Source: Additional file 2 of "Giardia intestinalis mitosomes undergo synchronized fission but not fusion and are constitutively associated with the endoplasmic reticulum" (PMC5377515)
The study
The authors use live imaging and fixed, immunolabelled cells to study the dynamics of mitosomes, very reduced forms of mitochondria, in Giardia intestinalis (strain WB) over the cell cycle and during encystation. Trophozoites, the motile stage, have many small mitosomes: a central group between the two nuclei and peripheral ones in the cytoplasm.

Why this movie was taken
It is the live-cell view of mitosomes in a cell going through division. The culture was enriched for mitotic trophozoites with albendazole (100 ng/ml, 6 h, 37 °C), then washed to remove the drug. Cells express the mitosomal protein IscU fused to a Halo tag, stained with the TMR Halo ligand, so red marks mitosomes carrying the tagged protein. Nuclei and cell outline are not labelled. Single panel, fluorescence channel only; Additional files 3 and 4 are the DIC and merged versions. Spinning-disc confocal, 60× objective. Frame interval, scale and any projection used are not stated for this movie; no clock or scale bar is visible in the frames supplied.

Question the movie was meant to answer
What happens to the number, shape and position of the mitosomes while a living cell passes through mitosis?

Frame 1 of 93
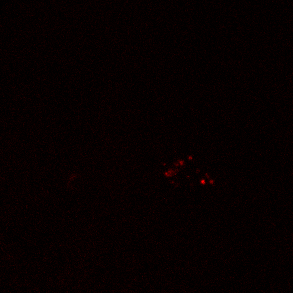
The mitosomes of this *Giardia* trophozoite lie as separate small bodies in two loose groups, with no sign of a connected network. IscU, the tagged protein, is the matrix scaffold on which iron-sulfur clusters are built, the main known job of these organelles, which have lost their genome and respiration. Each bright spot therefore reports one mitosome, or several too close to resolve, since mitosomes are only about 50-200 nm across [PMC8422661].

In interphase cells, a central group sits between the two nuclei near the basal bodies and flagellar axonemes, while others scatter in the cytoplasm. Without a genome, mitosomes could in theory be rebuilt from scratch, but later work found central mitosomes tied to flagellar axonemes and passed on with them [PMC8422661]. The movie asks whether they divide, change shape or move during mitosis, after release from albendazole, which blocks tubulin assembly.

Here, the matching DIC movie shows a broad body drawn out into a tail. An elongated cluster of partly merged spots crosses the broad part, and a smaller group with the brightest mitosome lies at the base of the tail. Nuclei are not marked, so I cannot say which spots are the central group or assign the mitotic stage. The unequal brightness could mean different IscU content, unresolved clumping or focal depth.

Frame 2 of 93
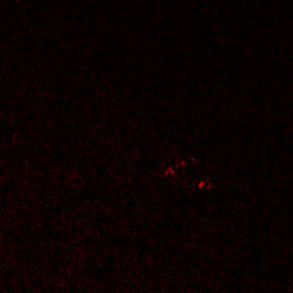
The mitosomes keep their two-group arrangement, and most of their movement looks shared. The outlying mitosome at the end of the elongated cluster, the far end of that cluster and the smaller group all shift in the same rotational sense, as if the trophozoite turned slightly as a unit. Beating flagella could probably cause such a turn, though drift is also possible. Nothing here requires individual mitosomes to be transported, and the two groups do not clearly move apart.

Within the elongated cluster, the merged patch now resolves into at least two or three close spots, which supports packed, separate organelles over one large body. The brightest mitosome and the outlying one look slightly elongated, but a small tilt, overlapping neighbours or motion during exposure could do this, so it is not evidence of division. The faintest mitosomes are harder to find against a noisier background, so their apparent loss does not show that the number fell.

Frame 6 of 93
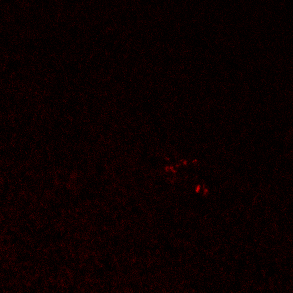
The mitosomes again turn as one unit, which strengthens the earlier reading that the whole trophozoite is rotating rather than transporting organelles individually. They hold nearly still at first. Then, late in the interval, the elongated cluster, the outlying mitosome and the smaller group all swing in the same sense by roughly ten degrees, keeping their spacing almost unchanged. A sudden turn fits a flagellar beat or a brief loss of attachment, though neither can be seen. The coherence suggests that most mitosomes are held in place within the cell, probably by cytoskeleton or crowded cytoplasm. The gap between groups shows no clear segregation.

The brightest mitosome is more clearly elongated, and at one point looked two-lobed. Two mitosomes lying close together, or one turned on its side, would give the same outline, so division is not shown. A faint mitosome beside the cluster is easier to see again, supporting focus and noise as the cause of the apparent losses.

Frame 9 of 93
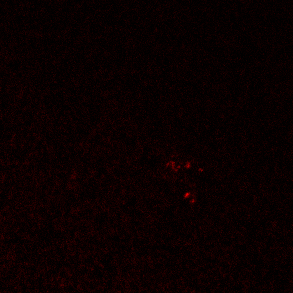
The trophozoite makes a larger turn and carries its mitosomes round with it. After a brief hold, the line from the elongated cluster to the outlying mitosome, the line to the smaller group, and the pair within that group all rotate the same way by roughly 25-30 degrees. The cluster-to-group distance stays nearly constant, so the two groups are still not segregating. Flagellar beating probably drives the turn, while cytoskeletal anchoring or crowded cytoplasm holds the organelles in place.

The brightest mitosome's long axis turns by about the same amount. Because it was already elongated while the cell was nearly still, motion blur alone is unlikely to explain its shape. It behaves like one elongated body or a closely held pair, and it has not separated into two.

The outlying mitosome sits slightly farther from its nearest cluster neighbour and looks paired. Tilt could produce both effects, and the cluster's changing spot pattern too, so neither local transport nor division is established.

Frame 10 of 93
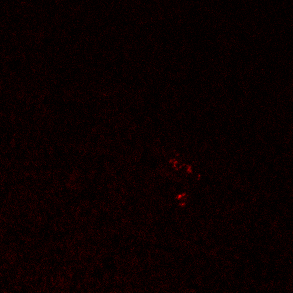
The trophozoite keeps turning in the same direction and carries its mitosomes round together, by roughly 20 degrees in one frame step. The axis of the elongated cluster, the line from it to the smaller group and the line between the main bodies of that group all rotate by similar angles, while their spacings barely change. The motion is therefore still that of the whole cell, probably driven by its flagella, and the two groups are not segregating.

The brightest mitosome now shows a dimmer lobe along its long axis, which has turned with the cell. This favours two closely held mitosomes, or one two-lobed body, over a simple elongated one. A slight tilt could have exposed a partner already there, so a single step does not show division.

The two parts of the outlying mitosome reorient by more than the cell does, so tilt, local wobble or noise in this weak signal probably contributes. A faint mitosome beside the cluster remains visible, giving no evidence that the number has changed.

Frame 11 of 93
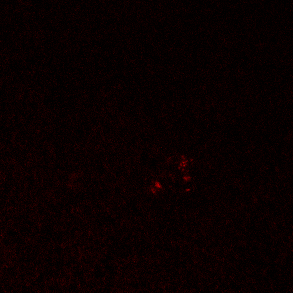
The trophozoite turns much faster, swinging roughly 50-60 degrees in one frame step in the same direction as before, and its mitosomes go round as a nearly rigid set. The cluster's axis, the line from the cluster to the smaller group, and the line between that group's two main bodies all rotate by similar amounts, with most spacings almost unchanged. Flagellar beating in a poorly attached cell probably drives this. Because the arrangement survives such a turn, the mitosomes must be well held in the cytoplasm, and the groups are still not segregating.

The far part of the cluster now resolves into several small spots, supporting separate packed mitosomes. The brightest mitosome's dimmer lobe has merged into a broader patch, so the two-lobed outline did not progress to separation; tilt or blur could explain that. Faint signal between the groups may be mitosomes brought into focus by tilt, so it does not show a rise in number.

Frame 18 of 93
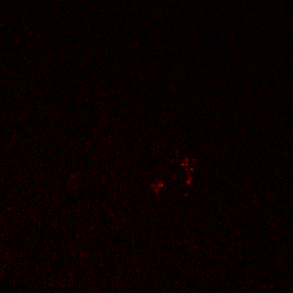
The trophozoite has almost stopped spinning. Its mitosomes swing together by only about 10 degrees, then partly back at the end, so the fast turn was a brief burst, as intermittent flagellar thrust or re-attachment might produce. The faint signal far from these mitosomes stays in place. In the matching DIC movie it comes from two small particles, far too small to be a trophozoite, and their stillness rules out stage drift. The brightest mitosome keeps its distance from the nearest body of the elongated cluster, so the two groups are still not segregating.

With the cell calmer, the cluster resolves more consistently into several separate mitosomes, one lying in the gap toward its nearest larger body. The outlying mitosome swings more than the rest and sits slightly farther out, so it may be less firmly held or at another depth.

The brightest mitosome and its dimmer neighbour stay side by side at the base of the tail, favouring two closely held bodies. Their broader, lobed outline appears only in the last frame, coinciding with the reversal, so tilt could explain it; neither division nor an increase in number is shown.

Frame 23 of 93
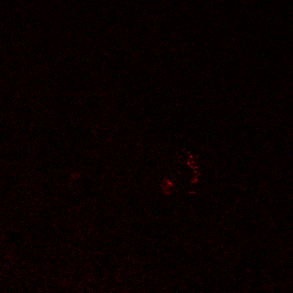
The trophozoite has stopped spinning and instead creeps sideways with only slight wobble, carrying both mitosome groups the same way by about a quarter of the gap between them. The small particles nearby stay put, so the cell itself is moving and the stage is not drifting. The slight net turn, about 6-8 degrees, is opposite to the earlier spin. The gap narrows slightly only in the last frame, when the brightest part of the smaller group shifts, so there is still no segregation.

In this calmer cell the elongated cluster reads as a chain of small, discrete mitosomes. Tethering along a cytoskeletal element such as an axoneme could give this line, but that is a guess, because no microtubules are marked. In the DIC view the body looks folded and lobed, with the chain along its convex side, so a fold in the cell could also line the mitosomes up.

The brightest mitosome and its neighbour stay two-lobed at first, then become an upright patch, and finally a short bar with a dimmer lobe beside it. They reorient more than the cluster does, so local tilt or wobble is likely. The outlying mitosome looks stretched or paired only in the last frame, too brief to count as division.

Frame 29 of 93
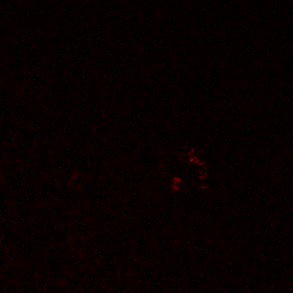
The trophozoite keeps creeping the same way and turns gently by roughly 10 degrees, mostly late in the interval and opposite to its early spin. The elongated cluster and the pair of lobes in the smaller group turn in the same sense, while the particles nearby stay put, so weak flagellar thrust is still the likely cause. The distance between the groups is almost unchanged, and segregation is still not visible.

The smaller group now reads as two lobes of similar brightness, kept at a nearly constant spacing as they turn. Each is broader than a single spot in the cluster, and the upper one briefly shows a dark centre. What I called the brightest mitosome is therefore probably several packed mitosomes or a defocused clump, and the lobes show no progressive separation.

The cluster's chain bends and opens a gap near its end, as though its links are flexible. Similar gaps come and go, so tilt could explain this, and neither mitosome division nor a change in number is established.

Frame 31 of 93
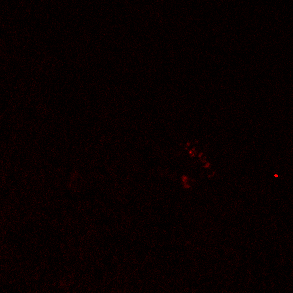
The trophozoite turns again as a unit, by roughly 20 degrees and mostly in the last step, so weak, intermittent flagellar thrust is still the likely cause. The cluster's axis, the line from it to the smaller group and the line between that group's lobes rotate by similar angles. Spacings change by only a few percent, so the groups are still not segregating, while the faint distant signal again stays put.

The bend and gap I noted in the mitosome chain have largely straightened out, and the outlying mitosome now continues the row. Such a quick reversal suits tilt, or flexible but persistent links between mitosomes, better than a breaking chain.

The smaller group's lobes look clearer midway, then join along one side at much the same spacing, so they are not progressively dividing. The compact bright speck far from the cell appears in only one frame, so it is probably an artefact or passing particle rather than a new mitosome.

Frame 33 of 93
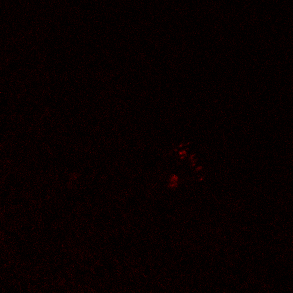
The trophozoite slides sideways by about a third of the distance between its two mitosome groups, then adds a slight turn of roughly 5-7 degrees in the last step. The elongated cluster, the outlying mitosome and the smaller group all take part, while the faint distant signal stays put, so weak flagellar propulsion remains likely. The distance between the groups is essentially unchanged, giving no sign of segregation.

The smaller group's lobes, still distinguishable midway, close into one mottled patch as the cell turns. This reversal argues against ongoing division of a two-lobed mitosome and fits a packed clump seen from a changing angle, although fusion cannot be excluded from this view alone.

The chain opens a gap behind its brightest mitosomes, leaving several small spots in a row, and the outlying mitosome sharpens into a single point. Tilt or refocusing could explain both, so the number of mitosomes has not demonstrably changed. The distant bright speck is absent in both later frames, supporting its reading as an artefact or passing particle.

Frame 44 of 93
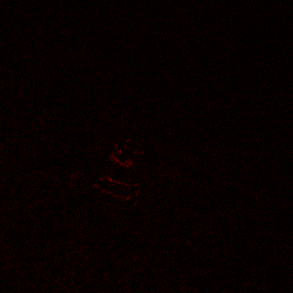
The trophozoite first turns back and forth, then flips over and bolts. It turns about 15 degrees one way and then roughly 35 degrees back with little travel, while the DIC view shows the body opening into an oval lobe and a wedge above the tail. The chain of mitosomes runs across both, and its outlying end opens away from the clump in the smaller group by roughly a third. One frame before the bolt, the clump at the base of the tail drops out of view while the chain stays visible, probably because that part of the cell swung out of focus as it rolled.

The cell then jumps by about twice the earlier distance between its mitosome groups, toward the small particles, which stay put. In DIC it comes down flat on the glass as two broad bodies joined end to end, the shape of two daughters still connected. *Giardia* daughters in late cytokinesis are joined by their posterior ends [PMC3150270], so this cell is probably already past mitosis. Flagellar thrust and disc attachment would explain such a landing, though neither is resolved.

During the jump the mitosomes appear as nearly parallel, beaded arcs. These are most likely trails swept during image acquisition, because they arise abruptly with the movement; a sudden change to tubules is unlikely. Their unequal lengths suggest turning as well as travel, and mitosome number and shape cannot be read here.

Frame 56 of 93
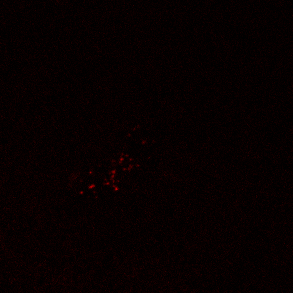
The two joined daughters now lie flat on the glass, and their mitosomes become visible throughout both. The matching DIC movie shows two broad bodies with their rounded edges facing apart and a bridge between them, so this is probably late cytokinesis. The arcs are replaced by many discrete mitosomes, so they were motion trails and not tubules. About 19 spots resolve at first and 27-30 by the end, against roughly 10-20 before the landing; flattening into focus is the likely reason, so division of mitosomes is not established.

The daughters start with similar numbers, about nine on each side of the bridge. Mitosomes deep in the daughter beside the particles keep their positions, suggesting this daughter is held, perhaps by disc attachment. Its cluster next to the bridge swings early from lying along the pair to lying across it, then holds. The far daughter's outermost mitosomes move outward early by about a tenth of the row's length and then pause.

The far daughter's looser mitosomes do not follow its outer part. They gather into a compact group in the bridge, about a third closer to the held daughter's cluster, while the far body's outline slides away from them. Cytoplasm drawn into the bridge, or links to axonemes that cross it, could hold them there; both are guesses. The firmly held set of the earlier turns is no longer rigid.

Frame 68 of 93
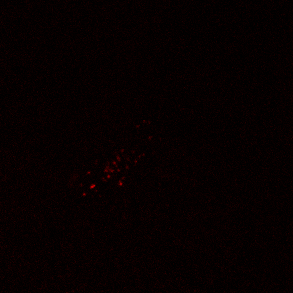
The joined daughters are pulling apart. Mitosomes deep in the held daughter stay put, while the far daughter's withdraw steadily after a brief hold, ending about 9-15% farther away depending on which one is followed. The matching DIC movie shows the far daughter's rounded front sliding outward and the bridge becoming narrower. *Giardia* daughters need flagellar beating to finish separating [PMC3150270], so flagella may supply the pull, though none is resolved here.

The mitosomes in and beside the bridge do not follow the far daughter. Those that had gathered in the bridge shift toward the held daughter, and the two compact groups merge into a looser row with no clear gap. About two thirds of the spots, and most of the signal, now lie on the held daughter's side of the narrowest point. The far daughter keeps fewer and fainter ones, although a different focal depth could dim them.

Midway, the held daughter's cluster near the bridge briefly smears into short parallel bars while its deeper mitosomes stay sharp, so that region alone jerked during acquisition. The rod-shaped mitosome stays one elongated body, with any central dip no larger than the noise. The number of spots shows no trend, so mitosome division is not seen.

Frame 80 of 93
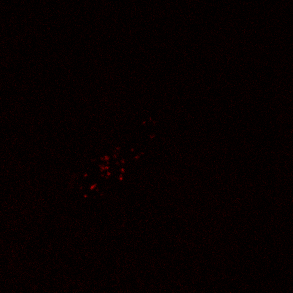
The daughters keep separating, but more slowly. Mitosomes deep in the held daughter shift only slightly, while the far daughter's creep outward, making the row about 2-7% longer depending on which far mitosome is followed. In the matching DIC movie the bridge remains but is slimmer and off-centre, so cytokinesis is still incomplete.

The mitosomes next to the bridge rearrange more than the ends. They shift gradually into two strings lying across the row with a clearer gap between them. Both strings lie in the held daughter, on the same side of the narrowest part of the bridge, so the gap does not divide one daughter's mitosomes from the other's. Only a few remain in the bridge, and the far daughter keeps several faint ones. Mitosomes that lagged in the bridge have thus been drawn into the held daughter, probably with the cytoplasm as the bridge thins; neighbours move as sets, which argues against independent transport.

The rod-shaped mitosome deep in the held daughter remains a single short rod, so there is no sign that it is dividing. The spot count stays at roughly 25-30, with no increase.

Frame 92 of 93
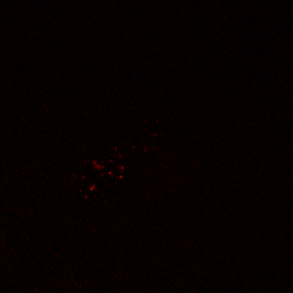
The daughters have nearly stopped moving apart but are not yet separate. The row grows by only about 2-4% and the pair's outline no longer lengthens, while the bridge seen in the matching DIC movie thins further to a narrow strand that still connects them. The movie ends before abscission.

The held daughter changes shape beside the bridge, and its mitosomes follow. A rounded bulge swells there early in the interval and then holds. Over the same frames the string of mitosomes nearer the held end swings by about 55 degrees, its free end moving toward the bulge, and then settles. The other string, along the opposite margin of this daughter, barely moves. The matching timing makes a local bulging of the cell the likeliest cause of the pivot, although a turning axoneme could drive both.

Fainter mitosomes on the far side of the strand shift toward the far daughter early on and then hold, as they would if each side were drawing in its own part of the bridge. By the end about 16 spots lie in the held daughter, about seven fainter ones on the far side and one or two at the strand. That split looks unequal, but the far daughter may lie out of focus. The rod-shaped mitosome stays single, and no increase in number is seen.

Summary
Mitosomes in *Giardia* are genome-less iron-sulfur cluster factories, and a dividing trophozoite normally passes existing ones to both daughters. No clock or interval is given, so times are frame numbers. Cell shape comes from the matching DIC movie.

In frames 1-11 the mitosomes formed two groups of discrete bodies that turned almost rigidly with the loose, tailed cell, most quickly at frames 10-11. From frames 18-42 the cell crept, wobbled and turned partly back; the groups did not segregate. At frames 43-44 it flipped and landed flat as two bodies joined by a bridge, probably daughters in late cytokinesis; the swept arcs are motion trails.

The far daughter then pulled away. The mitosome row lengthened by about a tenth by frame 48, another 9-15% between frames 56 and 68, and more slowly to frame 92. The bridge thinned but did not break. Mitosomes that lagged in the bridge ended mostly in the held daughter. Flagella may supply the pull, but they are not resolved.

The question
This movie answers the question partly, because it probably starts after mitosis and shows cytokinesis. On shape, mitosomes stay small and discrete, without a network or long tubules.

On position, both daughters contain mitosomes from the moment they are seen flat, about nine spots each at frame 45. By frame 90 about 16 lie in the held daughter and seven fainter ones on the far side. The split may be truly unequal, or the far daughter may be out of focus. The earlier splitting of the central group is not shown.

On number, more spots resolve after the landing, roughly 25-30 against 10-20 before, as expected if the cell flattens into focus. The count shows no rise from frame 51 to 92, and no mitosome is seen to split. Any division during mitosis would have to be sought earlier, with nuclei labelled.

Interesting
1. Mitosomes keep their spacing through a turn of 50-60 degrees (frames 10-11). This fits live imaging of interphase cells, where they hardly moved for over 30 minutes [PMC5142787]. Central ones are linked to axonemes by a microtubular fibre, and others contact the ER [PMC8422661]. I am fairly confident of the coherence, not of which link matters here. Tracking with tubulin or ER co-labelled, with and without microtubule disruption, would test this.

2. Mitosomes in the bridge move in sets into the held daughter, and one string then swings by about 55 degrees as a bulge forms beside the bridge (frames 80-88). Cytoplasm recoiling from the thinning bridge could carry them; attachment to axonemes is the alternative. Confidence is moderate for the link to cell shape and low for the mechanism. Imaging a free cytoplasmic marker and labelled axonemes together would separate the two.

3. The rod-shaped mitosome in the held daughter stays elongated and single from frame 46 to 92. At 50-200 nm [PMC8422661], one mitosome should appear round, so the rod could be two or more tethered organelles, or one unusually long one. Confidence is low. Bleaching one end would show whether the matrix is shared; super-resolution imaging with an outer-membrane marker would reveal separate membranes.

